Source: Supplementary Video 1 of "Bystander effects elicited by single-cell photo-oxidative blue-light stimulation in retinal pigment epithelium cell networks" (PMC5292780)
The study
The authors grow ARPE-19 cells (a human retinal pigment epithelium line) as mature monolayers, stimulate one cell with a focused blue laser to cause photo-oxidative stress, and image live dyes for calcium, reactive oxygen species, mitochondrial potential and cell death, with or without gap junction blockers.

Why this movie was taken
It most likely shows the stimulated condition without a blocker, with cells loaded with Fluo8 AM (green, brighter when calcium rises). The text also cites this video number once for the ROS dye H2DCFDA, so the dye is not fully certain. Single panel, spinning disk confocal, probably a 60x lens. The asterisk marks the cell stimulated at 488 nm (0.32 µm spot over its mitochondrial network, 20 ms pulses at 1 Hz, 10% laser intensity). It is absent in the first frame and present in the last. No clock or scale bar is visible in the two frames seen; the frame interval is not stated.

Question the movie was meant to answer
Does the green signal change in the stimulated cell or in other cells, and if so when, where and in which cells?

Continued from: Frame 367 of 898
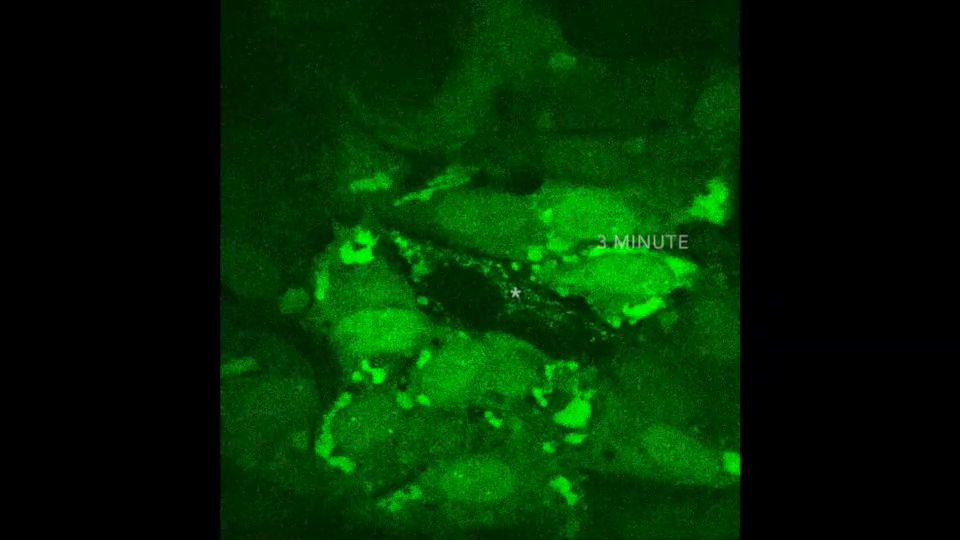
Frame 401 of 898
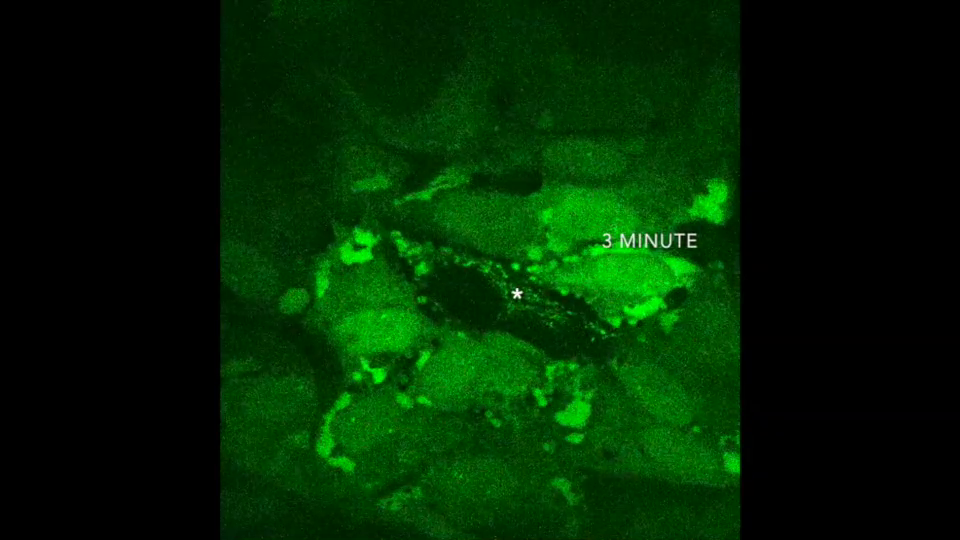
The outer cells keep firing separate calcium transients, while the direct neighbours slowly come down. The bottom cell's nucleus fades first; as it does, the lower-left cell rises once more and then declines, a complete brief transient. The elongated nucleus at lower right revives while its partner fades, so I dismissed their alternation too firmly last time; coupling or two unsynchronised clocks could produce it. The oval past the cell above fires again last. Such repeats fit cycles of IP3-triggered release and SERCA refilling.

The far-right cell lifts modestly, and a dark, rounded space becomes distinct between it and the cell beyond the compact body. This could be a dye-excluding vacuole or a gap opening as margins retract.

The left neighbour and the cell below dim slightly, suggesting clearance is gaining on release or entry, with some bleaching possible. The broad top cell fades further. The stimulated cell remains silent, its nucleus dark and its network intact.

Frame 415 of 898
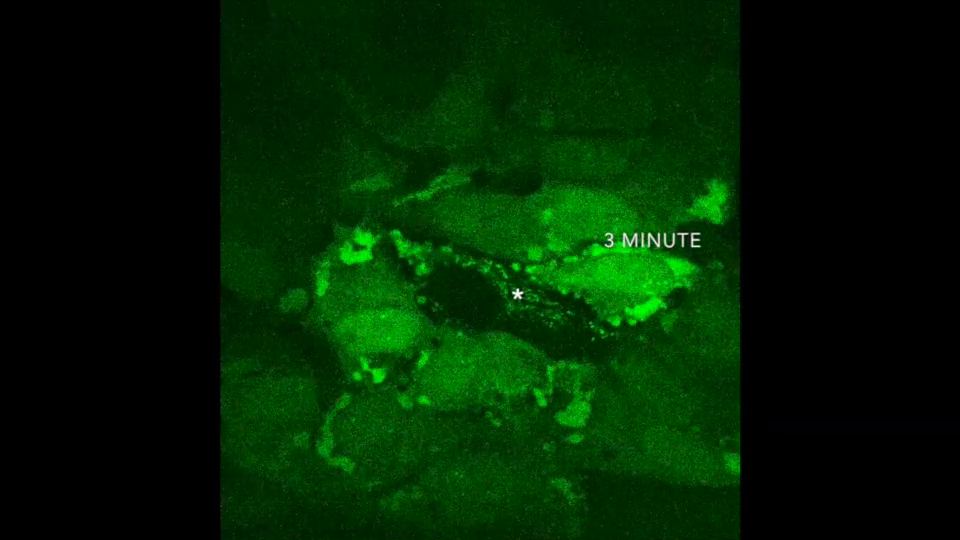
The outer cells are all in the falling phase of their calcium transients at once, with no clear new firing. The elongated nucleus at lower right fades first, and the oval past the cell above follows; the lower-left and bottom cells also sink, as does the small body beside the left neighbour. SERCA and plasma membrane pumps are probably outpacing release while IP3 receptors recover. This overlap need not mean the cells are synchronised.

The lower-left cell's curved margin dims with its body, so these patches follow that cell's calcium rather than being fixed dye deposits. The far-right cell falls too, and the dark space beside it loses contrast. Its sharpness last time therefore came at least partly from raised calcium around it, which weakens my suggestion of an opening gap.

The direct neighbours decline less, and the cell beyond the compact body stays brightest, so bleaching alone is unlikely to explain the uneven fall; sustained calcium entry or slower clearance there remains plausible. The stimulated cell is unchanged.

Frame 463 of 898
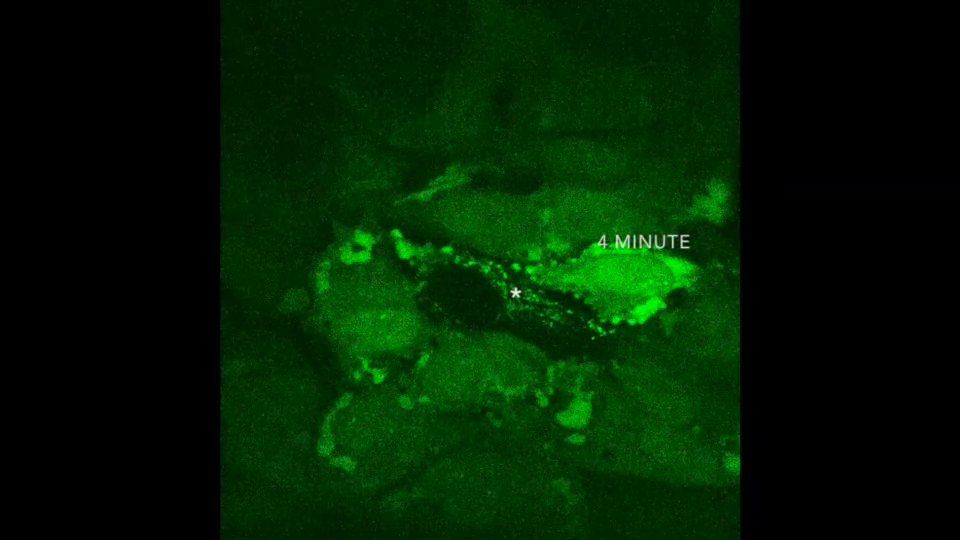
The outer cells break their shared quiet phase one at a time, so their calcium cycles still run without visible input from the stimulated cell. The lower-left cell fires first: its probable nucleus and curved margin rise steeply together, then fall together more slowly, again tying that margin to this cell. Its neighbour, the bottom cell, stays quiet and dim, so it has dropped out of the cycling. The small body beside the left neighbour follows, with a faint lift in the broad cell beyond it that matches it closely in time, supporting its identity as that cell's process. The elongated nucleus at lower right, its partner, the corner cell below them and, more weakly, the oval past the cell above rise at about the same time or slightly later. The staggered order fits local IP3-driven release with separate recovery times.

The lower-right partner rises almost together with the elongated nucleus, so their alternation was not a fixed pattern. By the "4 minute" caption most transients have faded.

Among direct neighbours, the left and lower cells and one of the two above dim further, while the one beyond the compact body stays high, suggesting impaired clearance or persistent entry there. The stimulated cell's dark nucleus and network persist.

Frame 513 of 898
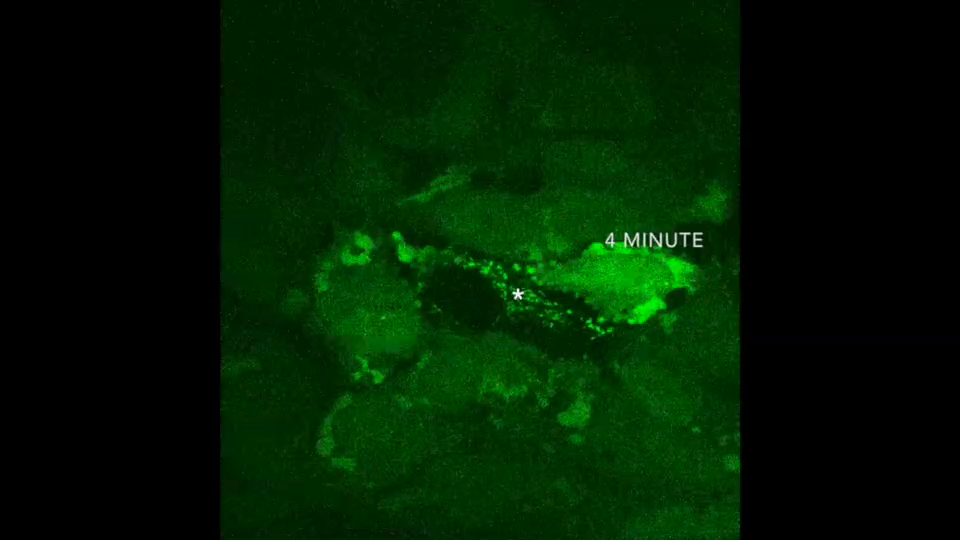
The outer cells complete another staggered calcium round. The lower-left cell fires first, its margin and probable nucleus rising quickly together and then fading more slowly. The small body beside the left neighbour and the broad cell beyond it rise and fade with it, again consistent with those two being one cell. The elongated nucleus at lower right becomes clearer later, and the bottom-right corner cell fires last, with a transient about as large as its previous one. This repeats the previous round's order, but the lower-right cells now trail by more frames, as separate cells with different recovery times would; weak coupling is still possible. The bottom cell no longer takes part.

The left, lower and upper direct neighbours keep declining, and even the cell beyond the compact body dims a little while staying brightest. Clearance is probably gaining on release or entry, with some bleaching likely.

Against this dimming, the stimulated cell's cytoplasmic network grows more distinct as bright granules around a still dark nucleus. In a companion movie of this paper with a second marker that looks mitochondrial, the irradiated cell's green dye settles onto that network and remains in rounded bodies, so dye in damaged mitochondria is the likeliest source here; ER or photodamage autofluorescence remain possible. Membrane rupture remains unproven.

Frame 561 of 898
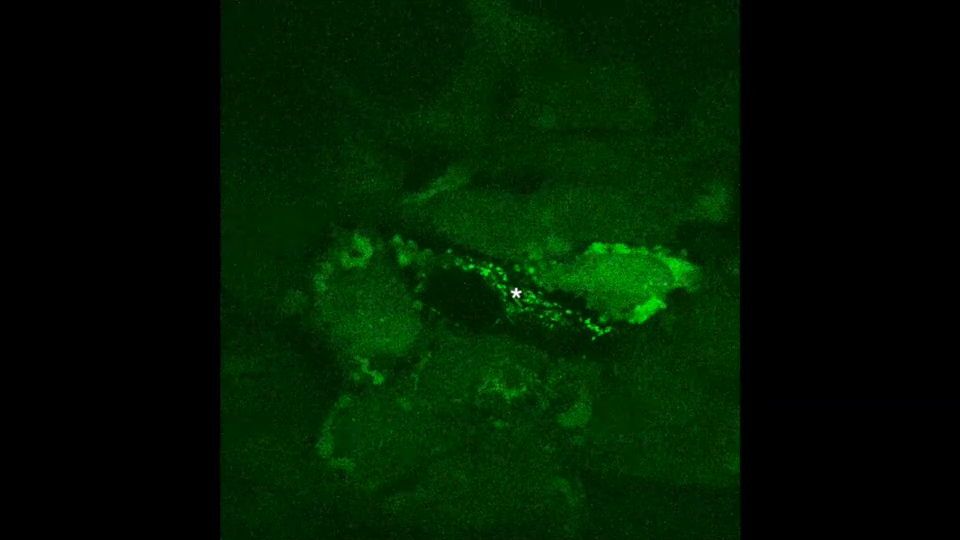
The calcium cycling is weakening, though it has not stopped. The lower-right elongated nucleus and the bottom-right corner cell fade into their surroundings first. The lower-left cell then makes one small transient, with its nucleus and curved margin lifting together and sinking again. The small body beside the left neighbour rises and falls at the same time. A faint lift near the top follows. Falling IP3 or partly emptied stores would shrink such responses. Bleaching could contribute, but it does not fit well as the main cause, because the corner cell's transient just before was still full-sized.

The cell beyond the compact body now dims clearly through its body, while its marginal patches stay bright, so its prolonged calcium rise is probably being cleared, perhaps with continued entry or trapped dye at the edge.

The stimulated cell keeps its dark nucleus and granular network. A fainter network also shows around the nucleus of the cell below, so dye retained in organelles is not unique to the irradiated cell and is weak evidence of injury on its own.

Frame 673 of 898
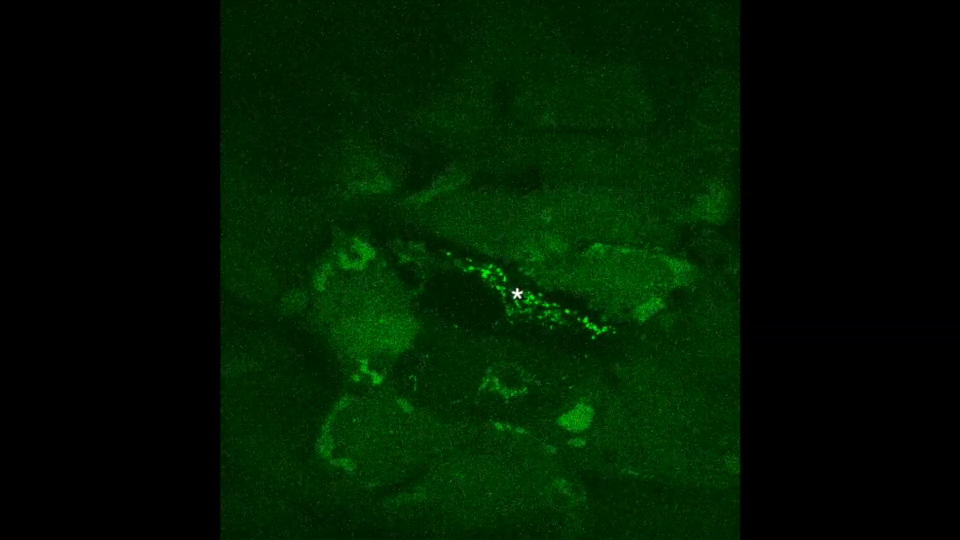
The last strongly raised direct neighbour is now clearing its calcium. The cell beyond the compact body dims steadily until it no longer outshines the left neighbour. Its marginal patches fall with it, so permanently trapped dye there now looks unlikely, although dye leakage or bleaching could contribute. The left neighbour stays raised and even brightens a little, which argues against uniform bleaching. The beaded bodies bordering the dimming cell fade too, so they probably belong to it rather than being debris from the source.

Weak cycling continues: the lower-left cell, the lower-right nuclei and the bottom-right corner cell lift within about ten frames of one another and then fade, while the bottom cell only drifts slowly upward. Lifts this close together could reflect coupling or a chance overlap of their cycles. Beside the cell below, a compact patch and smaller spots brighten and stay bright while that cell's body darkens to below its own resting level. They may be processes of another cell, or thin margins with local calcium entry.

The stimulated cell's granules persist around its dark nucleus without joining the cycling, consistent with organelle-held dye or autofluorescence. Death remains unproven.

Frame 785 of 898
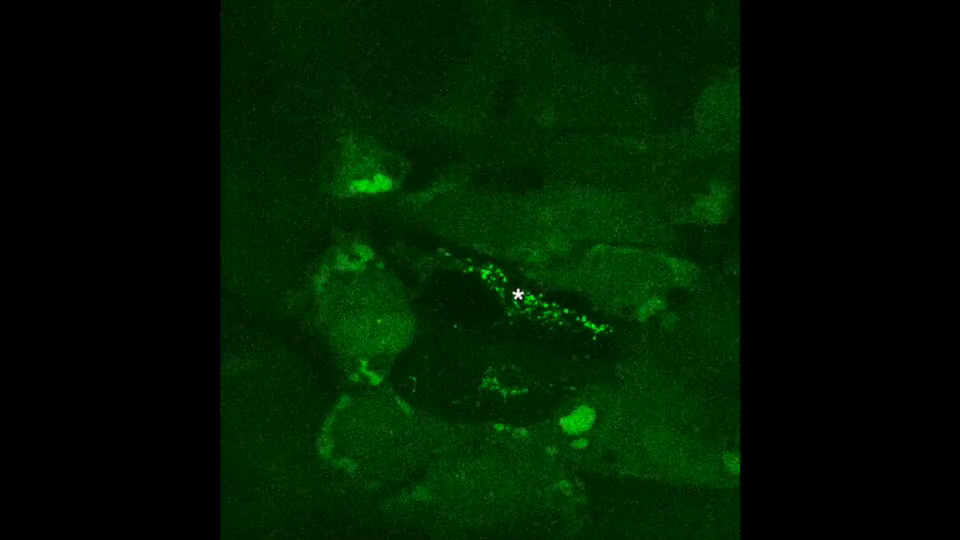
A cell near the left neighbour, beyond the stimulated cell's end, mounts a second calcium response while most of the network quiets. It had brightened once before, when the outer cells were first recruited, and had returned to rest. Its margin facing the source creeps up, then becomes intense as its body brightens; both stay raised, fading only partly, unlike the brief transients in other outer cells. Prolonged entry through the plasma membrane or slow clearance could sustain this. The trigger may be lingering ATP, a relayed messenger, delayed stress or spontaneous activity.

Several outer cells lift weakly within about thirty frames of one another: first the oval past the cell above and the far-right cell, then the lower-right nuclei and the bottom-right corner cell, and last the cell at the upper right edge. Loose synchrony like this could come from weak coupling or a shared extracellular signal. The cell beyond the compact body keeps dimming, while the left neighbour stays raised.

The cell below is now darker than the cells around it and well below its own resting level, apart from its perinuclear network, much like the stimulated cell. Clearing calcium alone should bring it back only to rest, so dye loss or extrusion is plausible, perhaps from secondary injury. The stimulated cell's granules persist, and neither cell is shown to be dead.

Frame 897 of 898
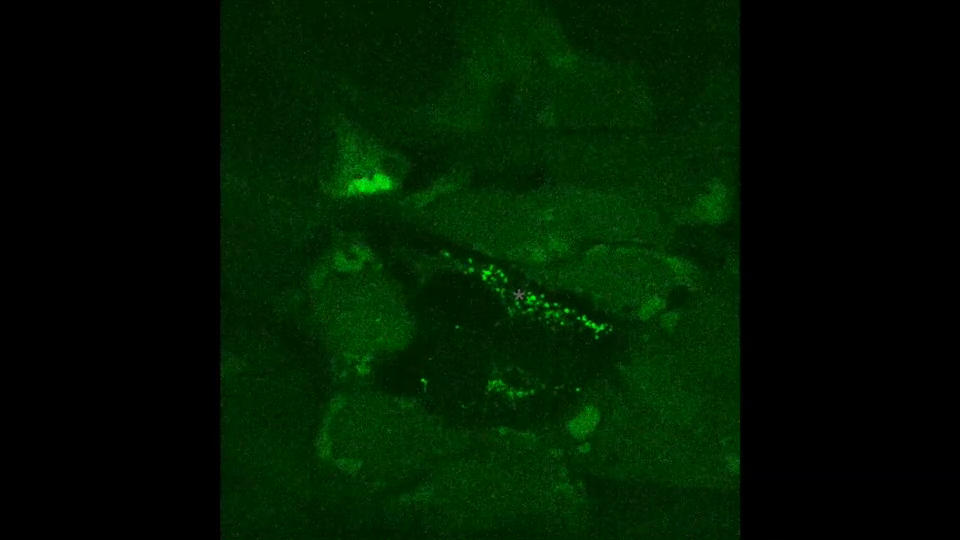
The network is settling, while the cell below the source comes to share the source's end state. Its remaining cytoplasmic signal sinks until the two dark cells are hard to separate, leaving granules around its nucleus and at one end. Dye loss or extrusion, followed by retention in organelles, would explain this better than calcium clearance alone, so injury may have spread, though no death marker is shown.

The compact patch beside that cell dims steadily, so its prolonged signal probably reflected calcium being slowly cleared. The left neighbour and its marginal patches fade too. The late-responding cell beyond it keeps its intense margin, arguing against bleaching alone and for continued local entry or poor clearance. The broad top cell lifts once more and partly falls back, so weak cycling persists without the source.

Overall, calcium signalling spread from one cell through several tiers and outlasted its trigger; only blockers can separate gap junctions from ATP.

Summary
ARPE-19 cells keep cytosolic calcium low, and other work shows that gap junctions and released ATP can carry calcium waves between them (PMC4466493). Here, light stress in one cell set off a calcium response that spread and outlasted its own. The dye (probably Fluo8) was dim at rest (frame 1). The stimulated cell rose throughout from about frame 100 and was fading by frame 195. Adjoining cells rose in staggered order (frames 195–217), and more distant cells followed (frames 225–307). Rises in neighbours while the source dimmed suggest regenerated release, probably from IP3-sensitive stores, rather than calcium leaking from the source. Outer cells then fired repeated transients every 40–58 frames, each at its own pace; most weakened between frames 463 and 561, while several direct neighbours stayed raised longer. Weak, loosely grouped lifts continued to the end. By frame 897 most cells had dimmed, but the stimulated cell and the cell below it were darker than at rest except for granules. The cells change smoothly through every fade of the marker and captions, so those fades are overlays, not cuts.

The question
Yes, the signal changes in the stimulated cell and in others. The stimulated cell responds first and alone (frame 113). Direct neighbours follow about 80–110 frames after it, with unequal delays (frames 195–223), then cells beyond them (frames 219–249), with weaker, distant responders by frame 307. Repeated transients continue past "4 minute" (frame 463).

The movie answers where, in what order and after how many frames. Captions change every 90 frames; if they mark minutes, a frame is about 0.7 s, neighbours lag the source by about a minute and outer cells cycle roughly every half minute. The start of illumination is less certain: this clock would begin near frame 91, after the asterisk appears. Reversible, repeating signals favour Fluo8 over H2DCFDA, without proving it. The outer cells measured show no transients in the first 180 frames, which makes spontaneous activity a poor explanation for the spread, though imaging effects later on cannot be excluded. The movie cannot separate gap junctions from ATP.

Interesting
1. The unmarked cell below the source ends equally dark, with granules (frames 673–897). It falls below its own resting level from about frame 600, as the source's nucleus did by frame 275, while other direct neighbours stay above theirs. Calcium clearance alone does not explain this; dye loss, perhaps from injury, could. In other cells, photodynamic injury of one cell led to apoptosis of neighbours by a gap-junction-dependent route with some ATP contribution (PMC4496347). The darkening is clear; injury is uncertain. Test with a death dye, a calcium-insensitive dye and gap junction blockers.

2. The cell past the source's far end responds twice: its margin facing the source becomes intense by frame 303, is near rest by 463, then rises again steeply around 700–740 and stays high to 897, its body following each time. The second, prolonged rise may be local calcium entry. The two responses are clear; patch ownership is only moderately sure. Test with membrane labelling, calcium-free medium and store-operated channel blockers.

3. Outer cells oscillate with the source silent, and not at one frequency: the oval past the cell above repeats about every 40 frames, the elongated lower-right nucleus every 48–58. Two rounds (frames 415–513) shared an order, led by the lower-left cell, but the lags grew, which fits separate clocks better than tight coupling. Weak lifts near frames 650 and 755–787 fall close together and could be coupled. Test with longer recordings, cross-correlation, apyrase, and gap junction or IP3 receptor blockers added after spreading.

